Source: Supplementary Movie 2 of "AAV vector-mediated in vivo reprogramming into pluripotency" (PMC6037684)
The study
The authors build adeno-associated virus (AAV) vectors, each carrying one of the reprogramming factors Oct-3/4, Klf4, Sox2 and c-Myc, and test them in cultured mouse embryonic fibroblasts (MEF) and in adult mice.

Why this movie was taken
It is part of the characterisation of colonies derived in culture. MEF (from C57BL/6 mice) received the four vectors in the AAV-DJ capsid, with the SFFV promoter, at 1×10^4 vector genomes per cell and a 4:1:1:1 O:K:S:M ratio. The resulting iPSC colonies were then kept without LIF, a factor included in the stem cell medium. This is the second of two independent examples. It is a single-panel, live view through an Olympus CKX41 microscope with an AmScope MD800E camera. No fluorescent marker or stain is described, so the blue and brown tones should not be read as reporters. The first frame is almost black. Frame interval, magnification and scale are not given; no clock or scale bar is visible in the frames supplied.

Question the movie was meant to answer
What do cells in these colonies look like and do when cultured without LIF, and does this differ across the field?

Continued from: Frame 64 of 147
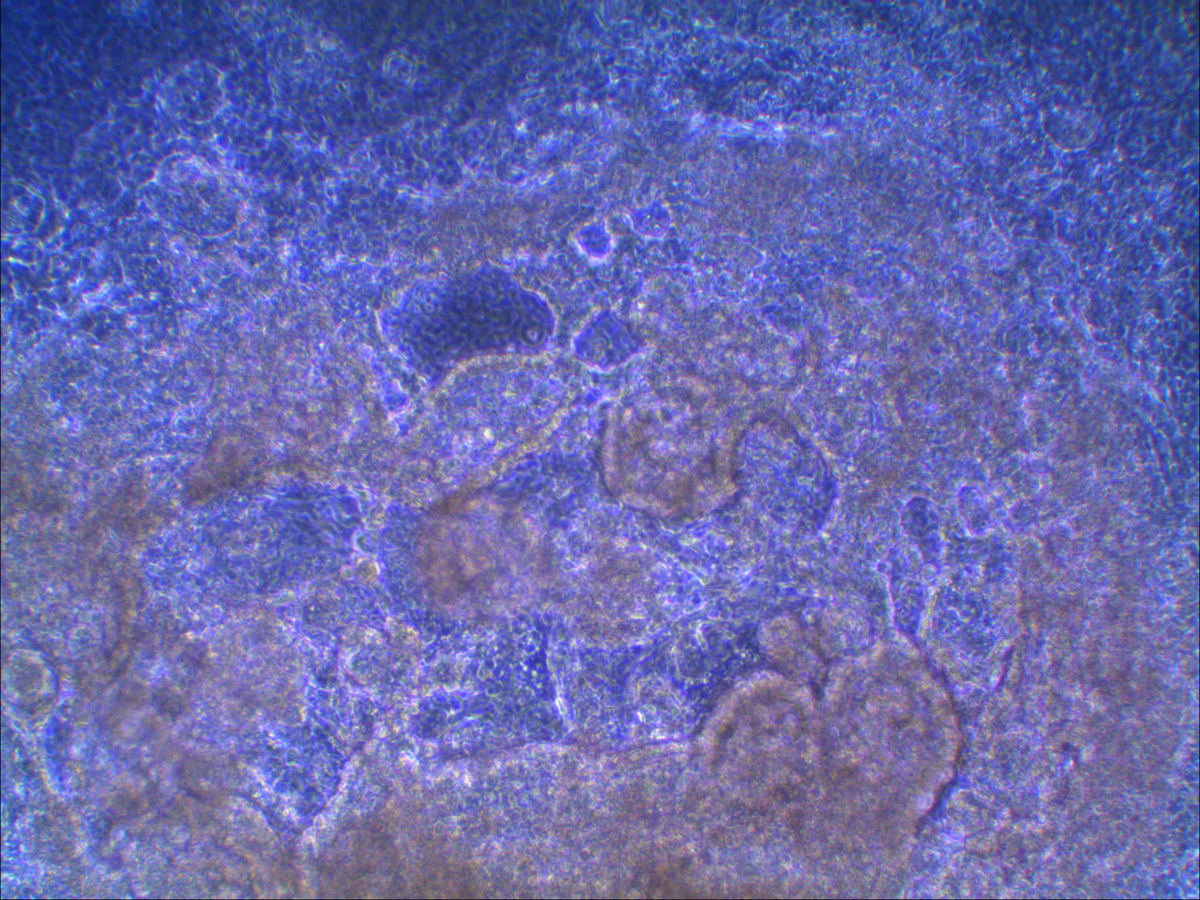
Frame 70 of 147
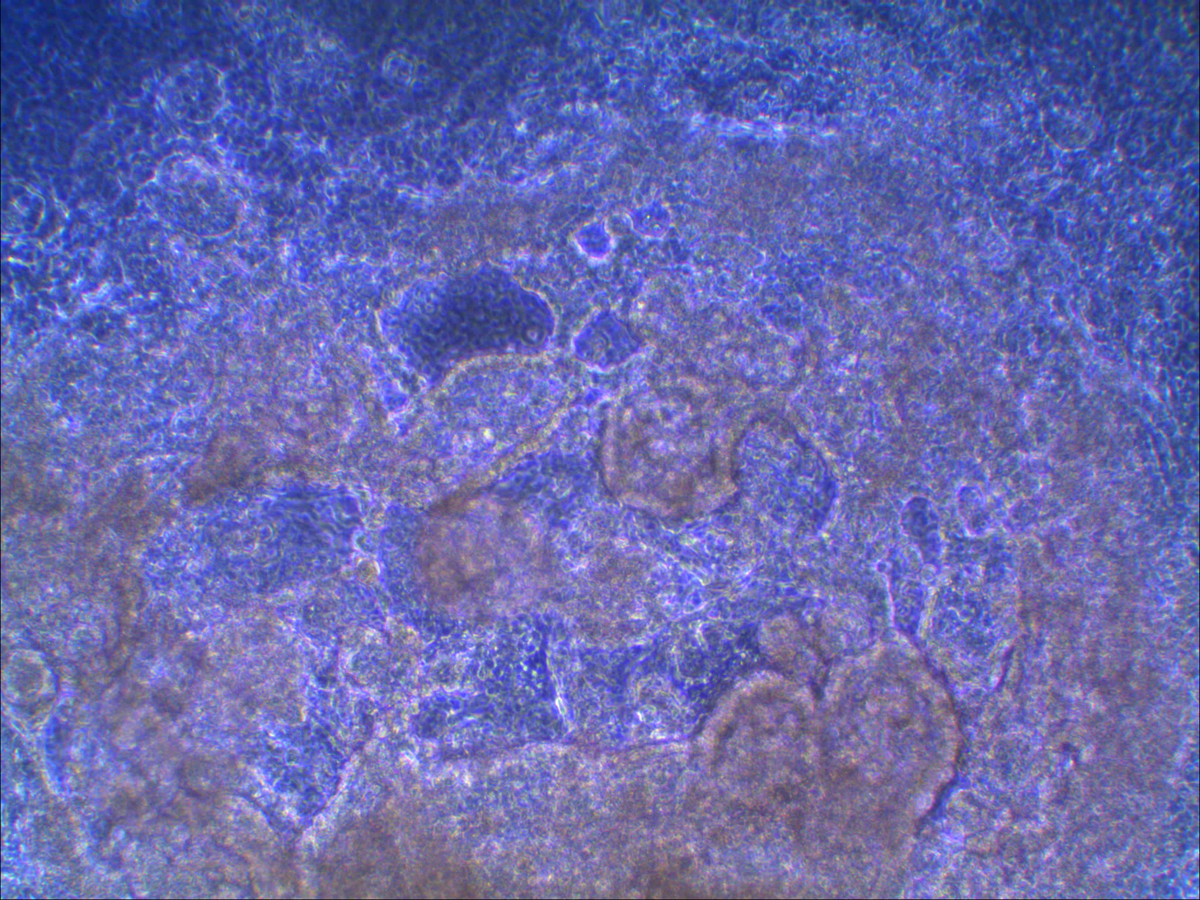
Two kinds of movement can now be separated in the compact mass. At frames 65 to 66 only its core shifts, together with a tug from the tissue beside the largest clear space, which beats at the same moment. At frames 68 to 69 the whole mass contracts, its nodule-facing border rounds up, and it is nearly back at rest in the current frame. The core movement comes about seven or eight frames after the last one, as the earlier core movements did, whereas whole-mass beats have come 8 to 12 frames apart.

The simplest reading is two groups of cells in one mass: a small core with a fast, steady pacemaker, and a larger group in the border and wall junction that fires more slowly and less evenly. Poor gap-junction coupling between them would allow this. The nodule contracts at frame 68, 11 frames after its last beat, and one paired lobe also moves near frame 68. The farther patch of thick tissue away from the nodule is contracting in the current frame. A cardiac-type fate is the likeliest explanation for this repeated, self-generated activity.

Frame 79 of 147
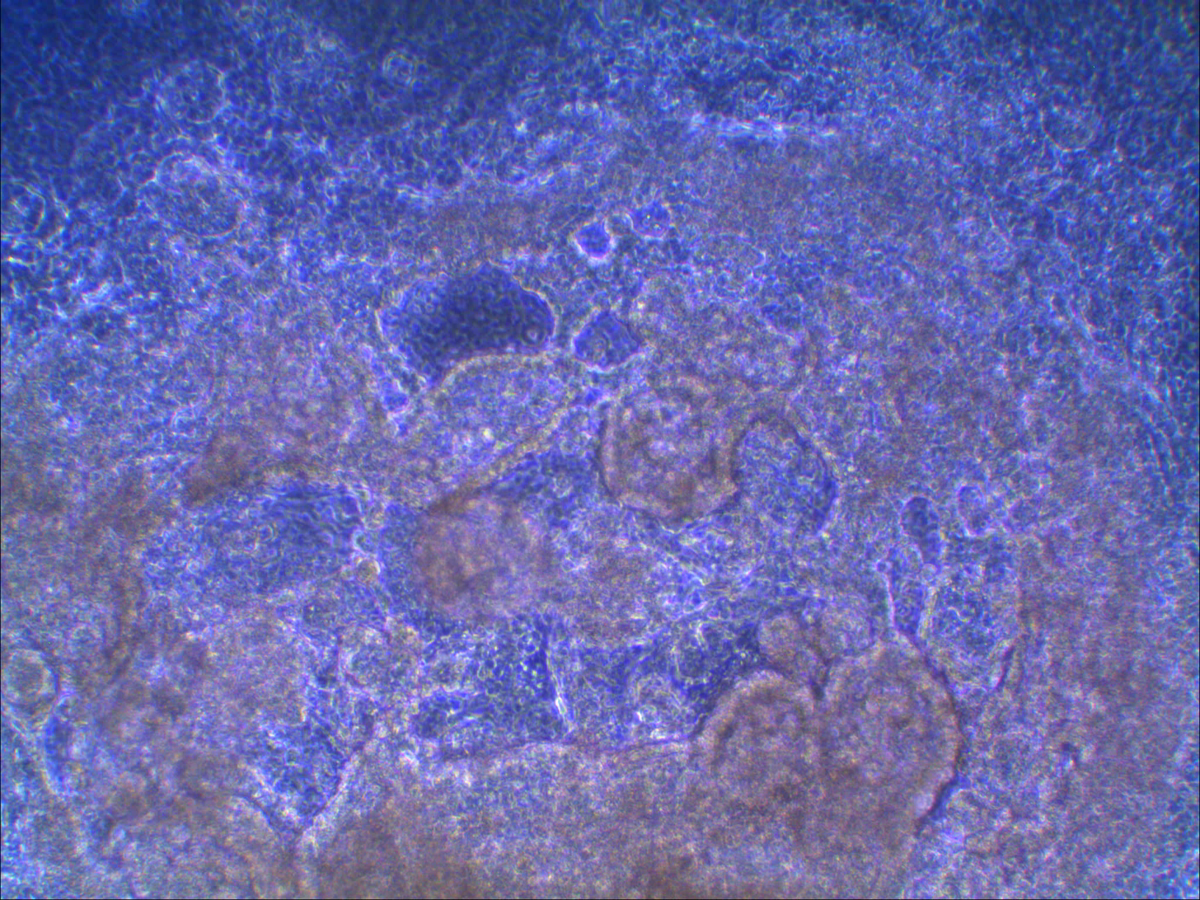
The thin sheet gives the strongest contraction of this interval, peaking at frame 75. Its cells converge from the mass side and from the lobe side, then spread back over the next two or three frames. This comes 13 frames after its last beat and about six after that of the mass, so the delay between the two has lengthened. Coupling that is weakening, or two pacemakers drifting apart, could produce this.

The compact mass as a whole stays relaxed. Only its core moves, at about frames 73 to 74, which keeps to its spacing of seven to eight frames. The core therefore does not seem to be reset by the slower whole-mass beats. The tissue beside the largest clear space beats at 72 and again at 78 to 79, still about six frames apart, and the nearer patch of thick tissue away from the nodule beats at 72. One paired lobe shifts weakly at 77. The thick-rimmed nodule is at rest.

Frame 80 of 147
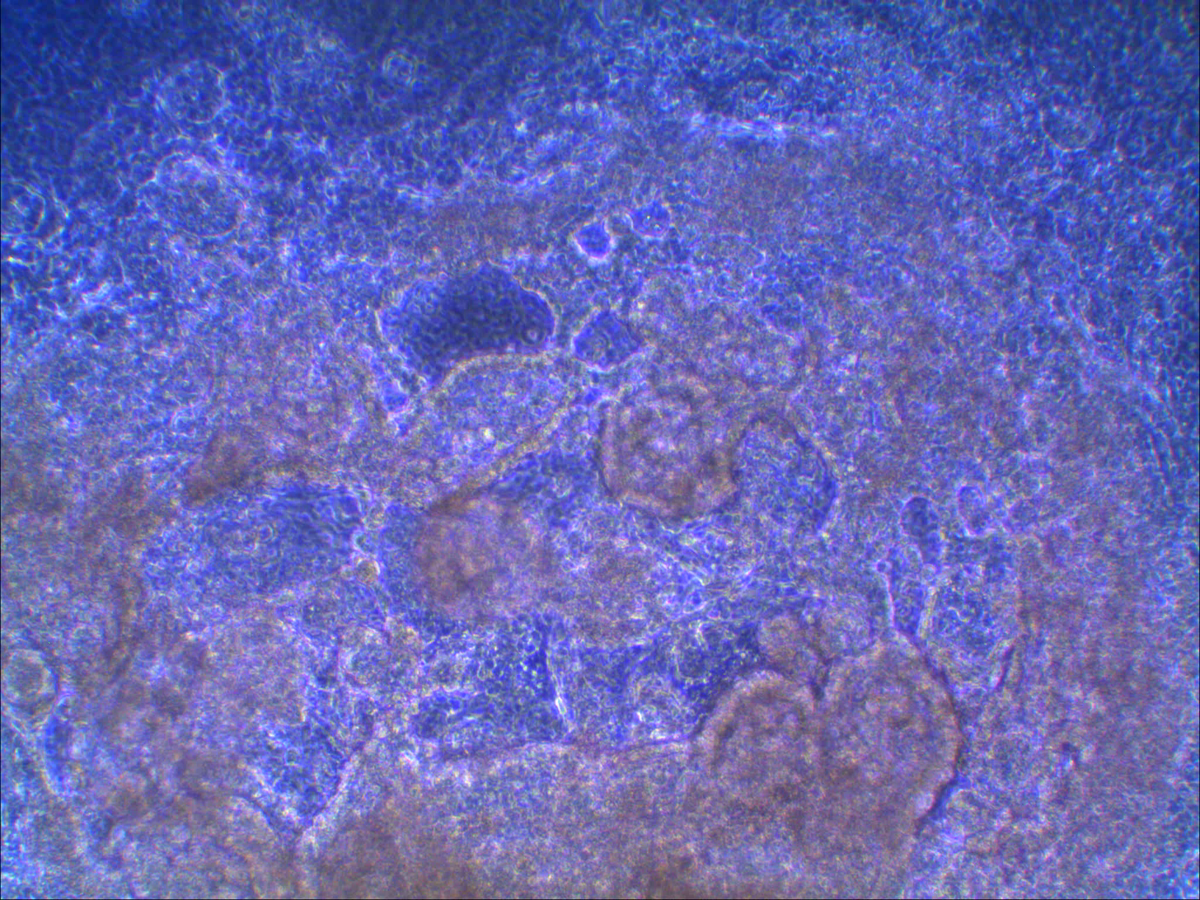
The thick-rimmed nodule contracts in this single step. Its interior cells draw inward while its rim holds nearly still, so the force is generated inside the nodule. This is about 12 frames after its last beat, close to its usual 11. The tissue beside the largest clear space is relaxing from its beat at frames 78 to 79 over the same step.

The compact mass shows no beat of its own. Fine texture changes across the whole field between these frames, which is an imaging effect, so its slightly better definition does not count as shortening. The thin sheet between nodule and lobes also rests: its elongated, strand-like cells stay aligned and do not converge. A nodule that fires while the sheet and mass beside it are quiet supports electrically separate foci, even though the tissues touch.

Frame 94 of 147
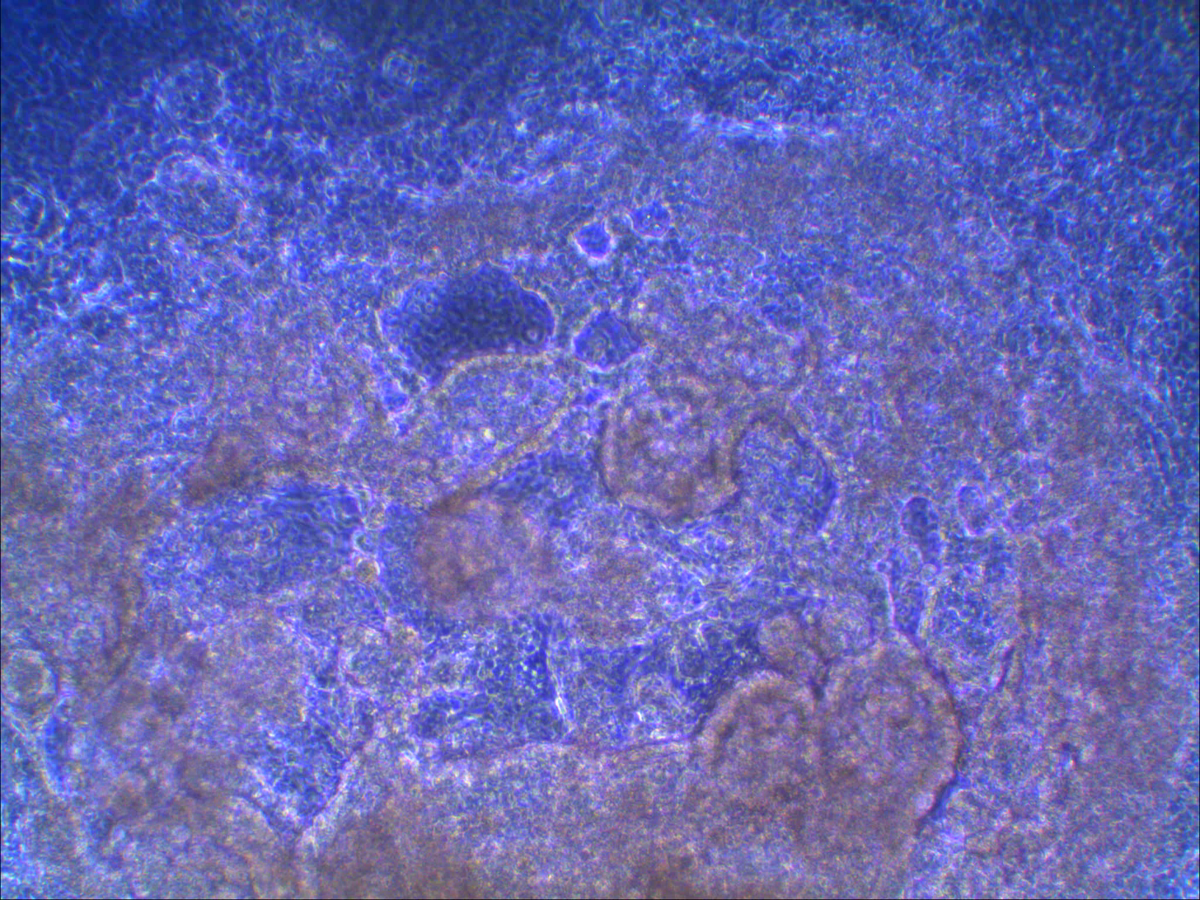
The compact mass contracts once as a whole, peaking at frame 84 and releasing over 85 to 86. That is 15 frames after its previous beat, its longest gap so far. Its core moves at about frames 81 and 89, so the faster core rhythm of seven to eight frames continues through the slower beat.

The thin sheet contracts at frames 90 to 91, seven frames after the mass and 16 after its own last beat. Mass and sheet have lengthened their gaps together, which argues for a delayed link between them, perhaps through poorly conducting cells. The nodule also contracts at frame 91, keeping to its own 11-frame rhythm, so several neighbours move at once and the whole area looks disturbed. The tissue beside the largest clear space beats at 85 and 91, and one paired lobe at 86. In the thick tissue away from the nodule, the farther patch beats at 82 and 91 and the nearer one at 83 and 93. By the current frame the main foci are at rest together.

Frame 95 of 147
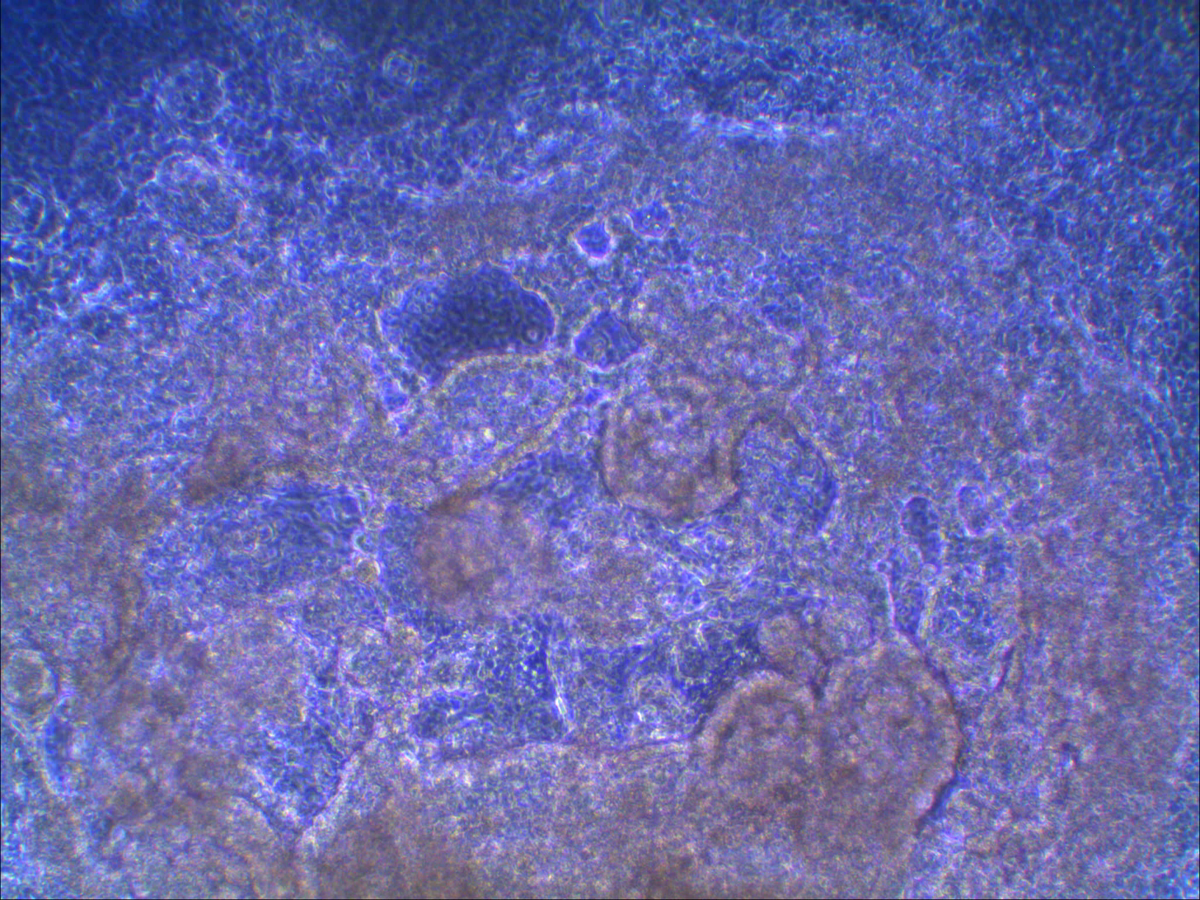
One of the paired lobes contracts weakly in this single step. Cells in the lobe farther from the compact mass shift by a small fraction of the lobe's width, nine frames after their last movement, in line with the regular nine-frame spacing they have kept. The lobe is therefore not passive, although its movement is the weakest of the foci and its smooth outline does not change.

The compact mass, the thin sheet and the thick-rimmed nodule rest. Between beats these tissues return closely to the same arrangement, as expected of elastic recoil after each release of tension. The ring-bordered nodule and the edge of the largest clear space stay in place, and the clear space keeps its fine cobblestone pattern, which supports the earlier idea of a thin cell sheet across its floor, perhaps epithelial-like.

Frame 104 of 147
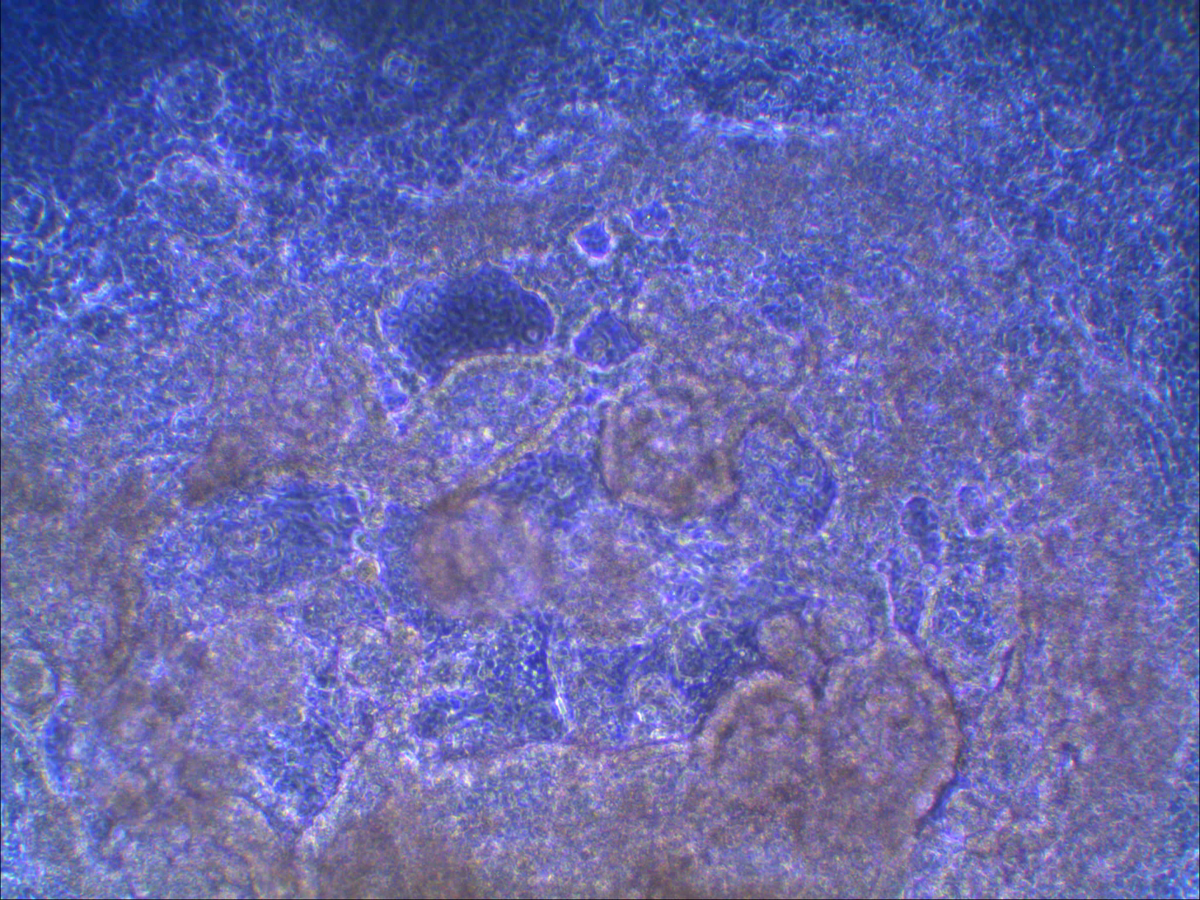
The compact mass contracts as a whole at frame 97 and relaxes over the next two or three frames. The movement is broad: the wall end slides against the mass, and the tissue beside the largest clear space beats at the same moment. The next activity, at frames 103 to 104, is different. The thin sheet draws its cells together about six frames after the mass, the thick-rimmed nodule contracts at 104, 13 frames after its last beat, and the core of the mass moves with its usual spacing of seven to eight frames. The mass border does not make its own sweep. The smoother, streakier look of the mass at 104 therefore comes from the core and the pull of its neighbours.

The nearer patch of thick tissue away from the nodule moves at about 103, and the farther one at 100 to 101. Several foci with different periods thus coincide at frame 104. Such coincidences are expected now and then from independent pacemakers, and they make the whole region seem to beat together for a moment.

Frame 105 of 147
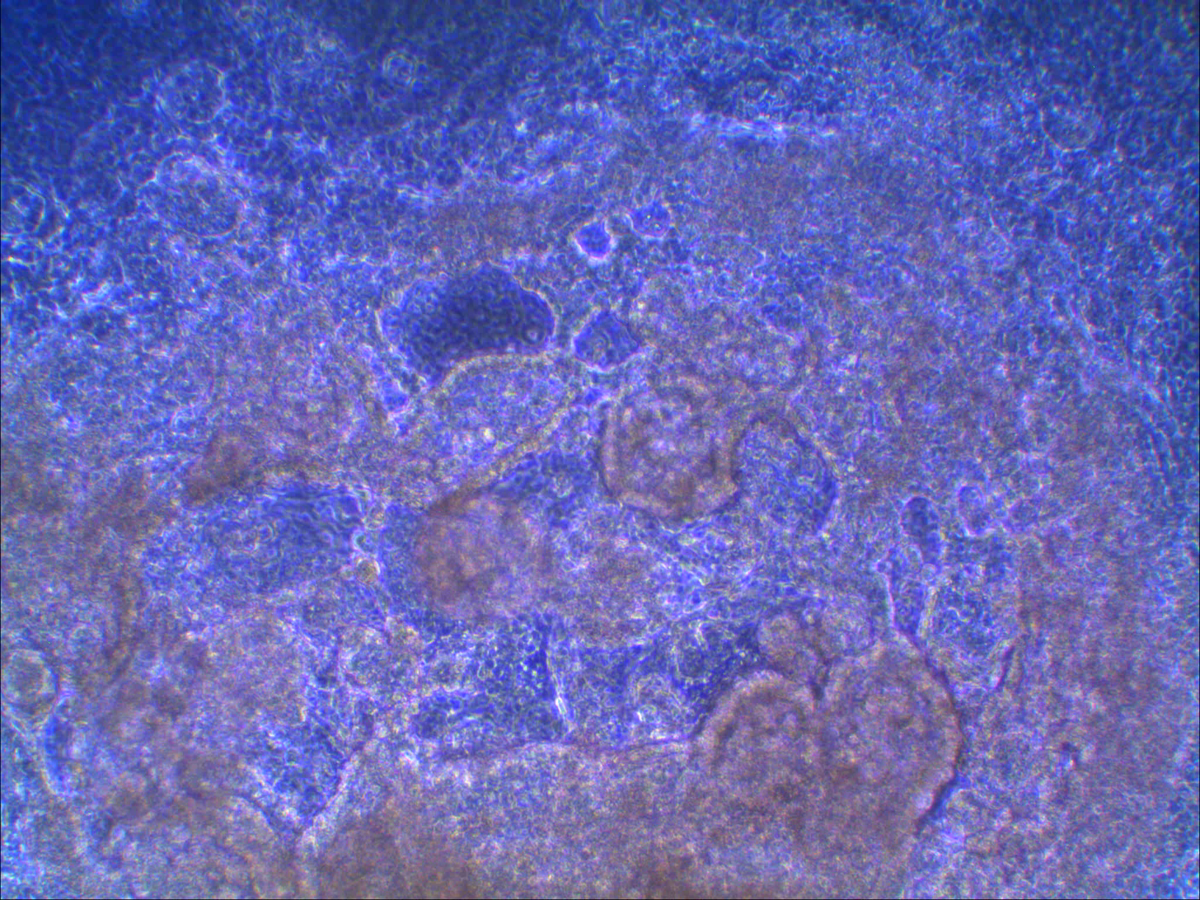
Several foci that coincided at frame 104 let go together in this single step. The thin sheet spreads back almost completely, and its smeared cells resolve into distinct outlines. The nodule's interior returns to rest, and so do the core of the compact mass and the tissue beside the largest clear space. Falling calcium would let actomyosin tension drop, while the stretched cells between foci recoil. The release looks abrupt here partly because fine detail is refreshed across the whole field at this frame.

The paired lobe that beats every nine frames or so does the opposite: it contracts as the others relax, about ten frames after its last movement. That rules out one shared signal for the whole field. Cells beside the bright strand stay in place, so a focus change is also unlikely.

